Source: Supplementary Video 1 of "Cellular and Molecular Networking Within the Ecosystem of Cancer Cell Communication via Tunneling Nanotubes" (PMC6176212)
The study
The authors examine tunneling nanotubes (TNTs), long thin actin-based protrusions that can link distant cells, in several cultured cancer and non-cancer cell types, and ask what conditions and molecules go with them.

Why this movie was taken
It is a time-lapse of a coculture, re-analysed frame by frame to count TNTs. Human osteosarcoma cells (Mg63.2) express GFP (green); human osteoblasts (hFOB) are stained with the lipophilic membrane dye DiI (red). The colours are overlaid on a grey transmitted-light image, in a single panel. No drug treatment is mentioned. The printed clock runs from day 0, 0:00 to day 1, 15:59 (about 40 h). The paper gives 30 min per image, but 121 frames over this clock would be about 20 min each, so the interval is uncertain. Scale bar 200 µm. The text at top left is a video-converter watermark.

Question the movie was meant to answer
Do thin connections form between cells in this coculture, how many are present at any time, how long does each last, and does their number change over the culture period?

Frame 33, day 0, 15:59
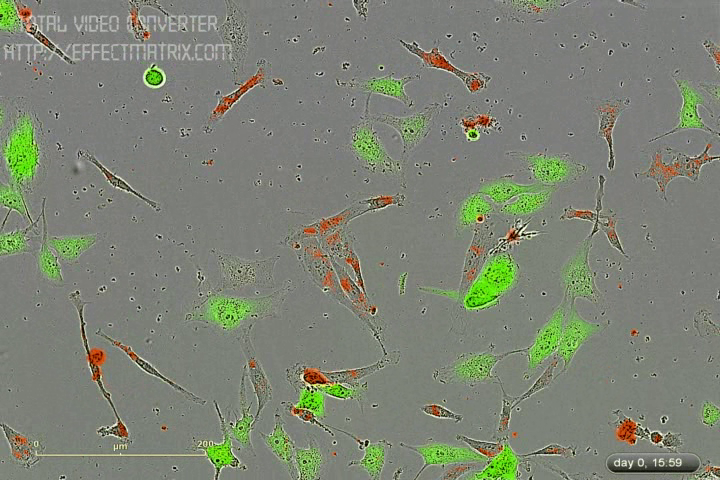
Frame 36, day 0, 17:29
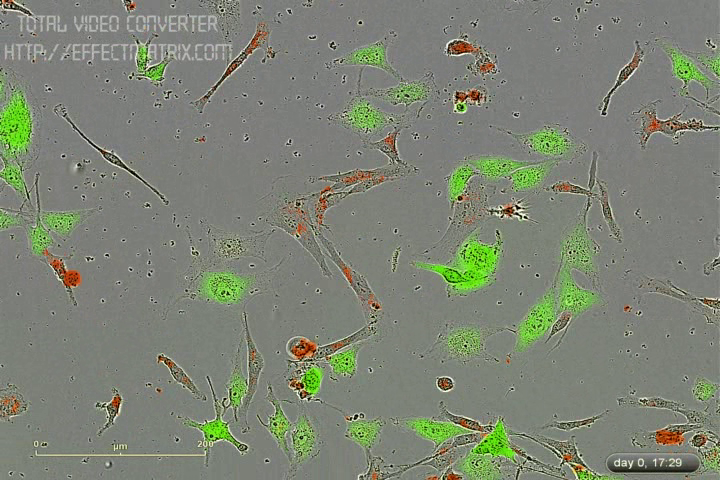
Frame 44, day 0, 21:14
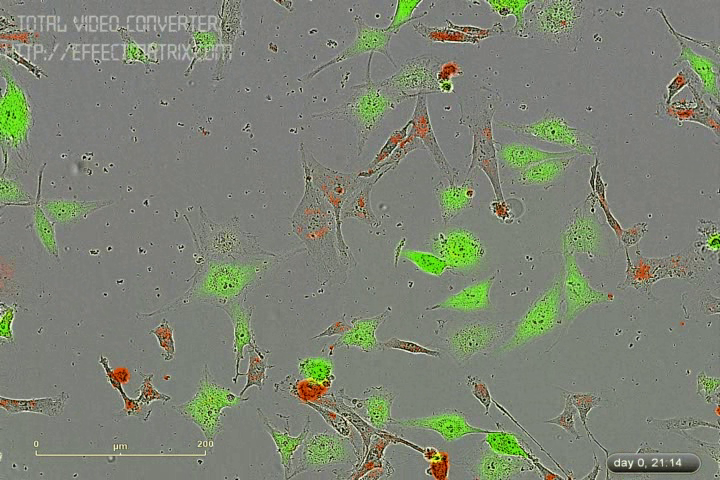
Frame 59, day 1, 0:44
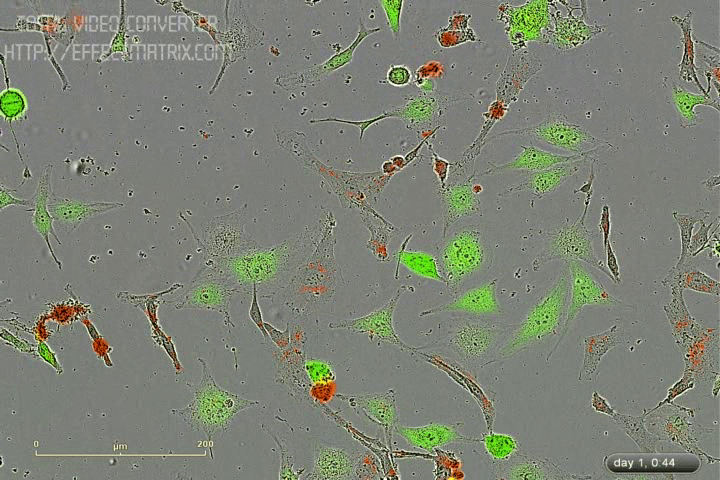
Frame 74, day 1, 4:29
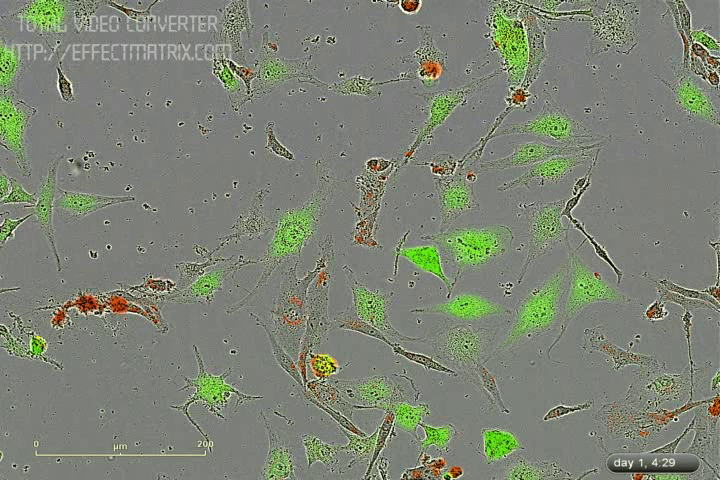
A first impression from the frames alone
A tumour cell leaves a foot-shaped, weakly GFP-positive remnant, which it touches again hours later and which changes shape. Seen: at frame 28 the bright tumour cell's process ends in a widened foot. By frame 31 the process is shorter and a detached, beaded rod lies about where the foot had been, with a faint GFP tint. The rod stays there for hours, looks longer by frames 52-79 (roughly 25 to 45 µm by eye), and the bright spindle's tip meets it from about frame 44. By frame 86 it has collapsed into a clump on that tip. Known: migrating cells can leave retraction fibres, migrasomes or membrane footprints on the substrate. Inference: this is a shed, still adhesive tumour-cell footprint that was pulled on and then gathered in, which would explain the lengthening and collapse better than loose debris. A remnant like this, when touched again, could also be scored as a nanotube. The notes do not mention it.

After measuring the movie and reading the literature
Tumour cell leaves a fragment that later lengthens
In one case, a faintly green scrap of tumour cell, which appeared just as a neighbouring tumour cell rounded up, stayed on the dish for about 16 hours, roughly doubled in length, mostly while another tumour cell touched it, and then collapsed into a clump within 15 minutes.

The object is real, but it is one case, and its likely history differs from the first reader's.

At frames 23-24 two bright tumour cells lie side by side, the upper with a long faint process running left. By frame 25 that cell is round, its process is gone, and a small green bead lies near the process's former line. By frames 31-32 there are three green cells, consistent with division. An osteoblast covers the spot at frame 29; at frame 30 a fan-shaped green piece lies free. I infer that the process end was severed during rounding, as reported for retraction fibres in Ras-transformed cells. Against this, only 1 of 14 hand-picked rounding events left such a piece, and sampling is 30 min. Shedding by the lower cell, the reader's version, remains a serious rival.

The piece is very probably tumour-derived: green excess 21-31 at frames 31-35, against at most 13 in debris. The signal fades to 12.5 by frame 42, and the late arms are barely above background.

Length rises from about 20 px (24 µm) to 26-28 px at frames 37-38, while the visible tip is 8-14 px away at either threshold. From frame 39 the faint threshold puts the tip at the measuring floor, so contact cannot be excluded. The early step also lacks a clean control: 5 of 24 small specks changed by as much or more, though all began under 7 px and may be mismatches. Most lengthening, to about 46 px (55 µm) by frame 58, came during contact and is plain by eye. Both ends moved apart relative to a debris speck although the cell touched the middle, which fits a sideways pull poorly. Spreading of the fragment and addition or traction by the touching cell are about equally likely. The cause is untested.

Between frames 84 and 85, about 15 min, the rod is replaced by compact bodies at the tip. They read as debris at frame 85 and green later, possibly through spill. Recoil is the natural reading; uptake is not shown.

The source paper does not mention it. Figure 3 and the text count nanotubes, none lasting over 2 h, so a rod touched for about 10 h is unlikely to be among them. Methods say 30 min per image, but the clock shows 15-min steps after frame 43.

Known remnants are much smaller or blebbing. What is left is one well-seen, unusually large, lengthening remnant. A membrane and actin marker with faster imaging from before rounding would decide its origin.

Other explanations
1. Shed by the lower cell's own process, as the reader wrote (about 30%). For: flare at its tip at f28; 13 of 14 rounding cells left nothing. Against: bead appears at f25 when the upper process vanished.
2. Osteoblast membrane or matrix fibre (about 8%). For: osteoblast crosses at f28-30; late arms lack GFP. Against: early green excess 21-31, no visible DiI; elongated non-green objects read at most 8.2.
3. Landed debris (about 5%). Against: GFP, position at the bead's site, fan-to-rod change.
4. Display or compression artefact (under 2%). Against: seen in transmitted light for over 50 frames.
5. Late rod is partly a T-shaped protrusion of the touching cell (about 35% for a substantial part). For: most lengthening is in contact; thin tips here look dark and GFP-poor. Against: the rod pre-exists and is continuous.
6. A counted nanotube (under 3%). It joins no two cells; contact lasts about 10 h against a printed maximum of 2 h.

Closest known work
NEAREST, opened (passages): PMC7614879, oncogenic Ras severs retraction fibres in mitotic rounding and daughters fail to reoccupy the footprint. Same: a rounding cell loses a substrate link. Differs: Ras not tested here; one large GFP-containing piece followed 16.5 h.
PMC11473597 (opened, passages): migrasomes 0.5-3 µm and retractosomes 50-250 nm from retraction fibres. Differs: this rod is 20-58 µm and lengthens.
PMC11906356 (opened, passages) and PMC12540046 (opened): blebbisomes, blebbing anucleate vesicles up to 20 µm. Differs: elongated, adherent, no blebbing seen.
PMC4552846 (not opened, abstract only): cut anucleate Dictyostelium fragments bleb.
LEFT AS NEW: one example of a large adherent remnant that lengthens and is contacted for about 10 h before collapse.

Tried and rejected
First tracing run returned nothing, redone on crops. Relaxed thresholds overran. First debris fiducial matched poorly. Automatic rounding detector found only 3 tracks and missed the event at f25, so its count was dropped for a hand-picked list. First speck control kept one track; the second is noisy for small specks. Row darkness did not fall clearly as length doubled, but phase contrast is not a mass measure. GFP after contact was not used to judge fusion because chroma blur spills from the bright cell. Literature checks returned mostly unrelated papers, so absence from print is not established.

